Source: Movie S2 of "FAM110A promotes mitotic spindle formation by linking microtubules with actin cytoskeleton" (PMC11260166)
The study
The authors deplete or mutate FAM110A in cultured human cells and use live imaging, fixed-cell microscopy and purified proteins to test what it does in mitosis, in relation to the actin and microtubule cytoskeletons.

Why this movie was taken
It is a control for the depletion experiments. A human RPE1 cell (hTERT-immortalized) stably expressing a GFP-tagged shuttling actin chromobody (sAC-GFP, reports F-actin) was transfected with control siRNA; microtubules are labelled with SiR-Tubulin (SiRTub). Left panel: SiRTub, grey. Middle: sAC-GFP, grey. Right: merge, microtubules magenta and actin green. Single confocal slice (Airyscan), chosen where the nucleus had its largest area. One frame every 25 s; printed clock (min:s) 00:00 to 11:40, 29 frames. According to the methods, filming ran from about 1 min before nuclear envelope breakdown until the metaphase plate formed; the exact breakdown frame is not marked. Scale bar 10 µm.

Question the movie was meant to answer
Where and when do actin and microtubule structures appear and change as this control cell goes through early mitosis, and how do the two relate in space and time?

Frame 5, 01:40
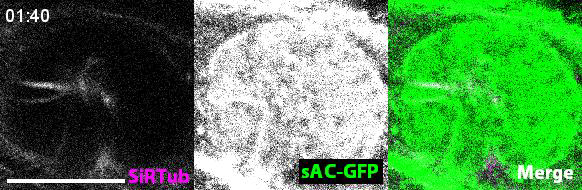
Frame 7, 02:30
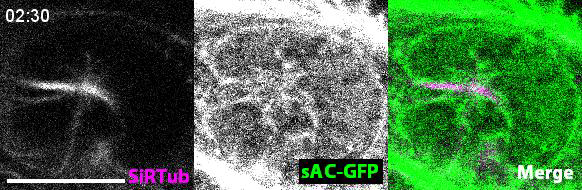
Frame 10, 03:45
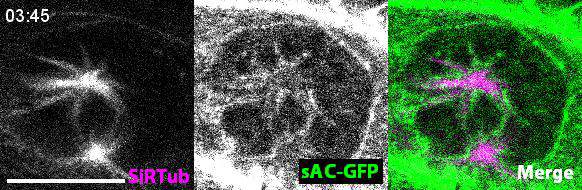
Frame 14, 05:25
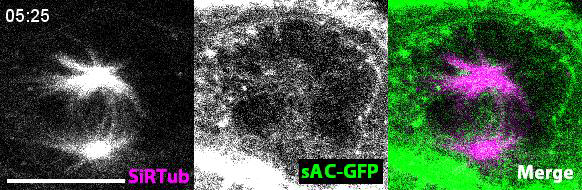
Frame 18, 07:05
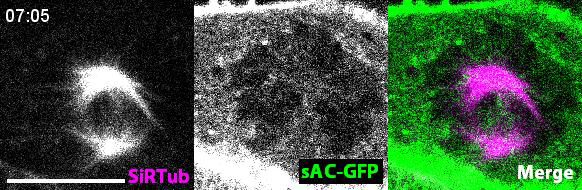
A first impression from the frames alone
Actin line and microtubule fibre shift inward together, then only the microtubules remain. Seen: the curved actin border at 03:20 straightens and moves toward the pole-to-pole axis by 04:35, by roughly 1 µm by eye. The faint tubulin fibre beside it shifts by a similar amount. By 05:00 the actin line is almost gone while the fibre is brighter. The notes treat this as actin coming before microtubules on a fixed path, but the path itself moves. Inference: both may sit on one envelope fold that collapses or is pulled taut, or they may be crosslinked. A protein linking actin and microtubules could act at such a site, which makes the handover relevant to the study.

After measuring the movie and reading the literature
Actin and microtubules share a moving spindle line
In one control cell, and more weakly in one rescued cell, an actin line and a microtubule fibre between the two spindle poles moved sideways about 1 µm together toward the line joining the poles, after which the actin line faded while the microtubules brightened.

Two limits come first: nothing here marks membrane, DNA or myosin, and each movie is one optical slice. What moves can be shown; what moves it cannot.

As this control cell enters mitosis, an actin line runs between the two asters along the edge of a rounded dark compartment, with a faint microtubule fibre beside it. From 03:20 to 04:35 both move toward the pole-to-pole axis, 1.3 µm for actin and 1.1 µm for tubulin once pole motion is removed. Both leave smooth oblique traces. A second fibre stays still, and the bright outer actin rim gives no tubulin signal, so drift and bleed-through are excluded. From 04:35 to 05:00 actin contrast falls from 109 to 28 and tubulin rises from 35 to 49. Diffuse actin probe remains.

The pairing is loose: within 0.2 µm at 03:45-04:10, but about 0.5 µm apart at 03:20 and 04:35. Meanwhile the outer actin rim closes in by about 1 µm. The simplest account, by inference, is one boundary drawn in with the shrinking nuclear remnant. Probe differences across the line hint at a fold, but one frame breaks the trend, and the opposite fibre does not move. Crosslinking, or a curved sheet crossing the slice, remain possible.

Does it repeat? In 1 of 2 other testable movies. In the wild-type rescue cell (S4) actin shifts 8 px and tubulin 5 px toward the axis over frames 7-10 while actin fades and tubulin brightens, though late actin is weak. In the S8 control actin moves before tubulin is clear, so no joint shift. The FAM110A-depleted S3 and the mutant S5 show no organised actin line to test.

The paper shows the handover itself: Fig. 4B arrowheads mark this line as actin guiding a kinetochore fibre. The passages read do not mention its sideways motion, and the supplementary tracing uses a single time point. Here tubulin covers the line by 02:55, so actin's lead is short or hidden by saturated nuclear probe. In S4 and S8 actin does come first, so guidance is not refuted.

Guidance (PMC6520610) and contraction on envelope remnants (PMC6634967, PMC13258745) are published. What is left is modest: in one cell clearly and one weakly, of three, the guidance path itself moves.

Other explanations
1. Actin-microtubule crosslinking, for example by FAM110A. For: parallel motion and 0.1-0.2 µm spacing in frames 10-11; seen in control and in wild-type rescue. Against: 0.4-0.6 µm spacing in frames 9, 12 and 13; S8 control lacks it; S3 and S5, where FAM110A function is reduced, have no comparable actin line, so the comparison cannot be made. About 20%.

2. Single-slice effect: different filaments come and go, or a curved sheet is cut at changing depth as the cell rounds. For: one slice, 25 s interval, two tubulin fibres at frame 14 and an outward jump after frame 13. Against: smooth traces in both channels, and a similar shift in S4. About 25%.

3. Drift, bleed-through or display artefact. Against: pole-axis frame, stationary left fibre, clean rim control. Under 5%.

4. Fixed actin track laid before microtubules. Against in the main movie: the path moves, and tubulin covers the line in all bands by frame 8. For, in S4: actin is strong at frames 5-6 when tubulin there is only 0.7-2.0, so actin leads by roughly 50 s; in S8 actin is also first. So actin leading is not refuted; only the fixed path is, where the shift occurs.

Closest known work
PMC11260166 (source, opened): same line and handover; movement not described in the passages read.

PMC6520610 (iScience 2019, opened at passages; nearest independent result): RPE-1 and NIH 3T3 cells with the same probe, actin filaments precede kinetochore fibres in kymographs, read as guidance. Left as new: sideways motion of the shared path.

PMC6634967 (eLife 2019, opened at passages): actomyosin on envelope remnants contracts within about 6 min of breakdown. Same inward rim motion; differs in being the outer network, not a line between asters.

PMC13258745 (eLife 2026, opened at passages): that contraction, present in RPE1, pushes chromosomes inward. Differs likewise.

PMC7262599 (abstract opening only): perinuclear actin interacts with microtubules in late G2/early prophase.

PMC7759381 (abstract only): microtubules, organelles and F-actin co-move in frog egg extract.

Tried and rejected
Drift rejected by the pole-axis frame and the stationary left fibre. Bleed-through rejected by the rim control. Chance peaks rejected by null paths, narrowly in frame 12. My first reading of S4 as inconclusive drift was changed after measuring it against the pole axis. My wider doubt about actin leading microtubules was dropped: S4 and S8 both show actin first. Early tubulin contrast at frames 5-7 was not used, since much comes from a stub near the upper aster. Fig. 4B could not be matched by computation because the figures are not in the sandbox.

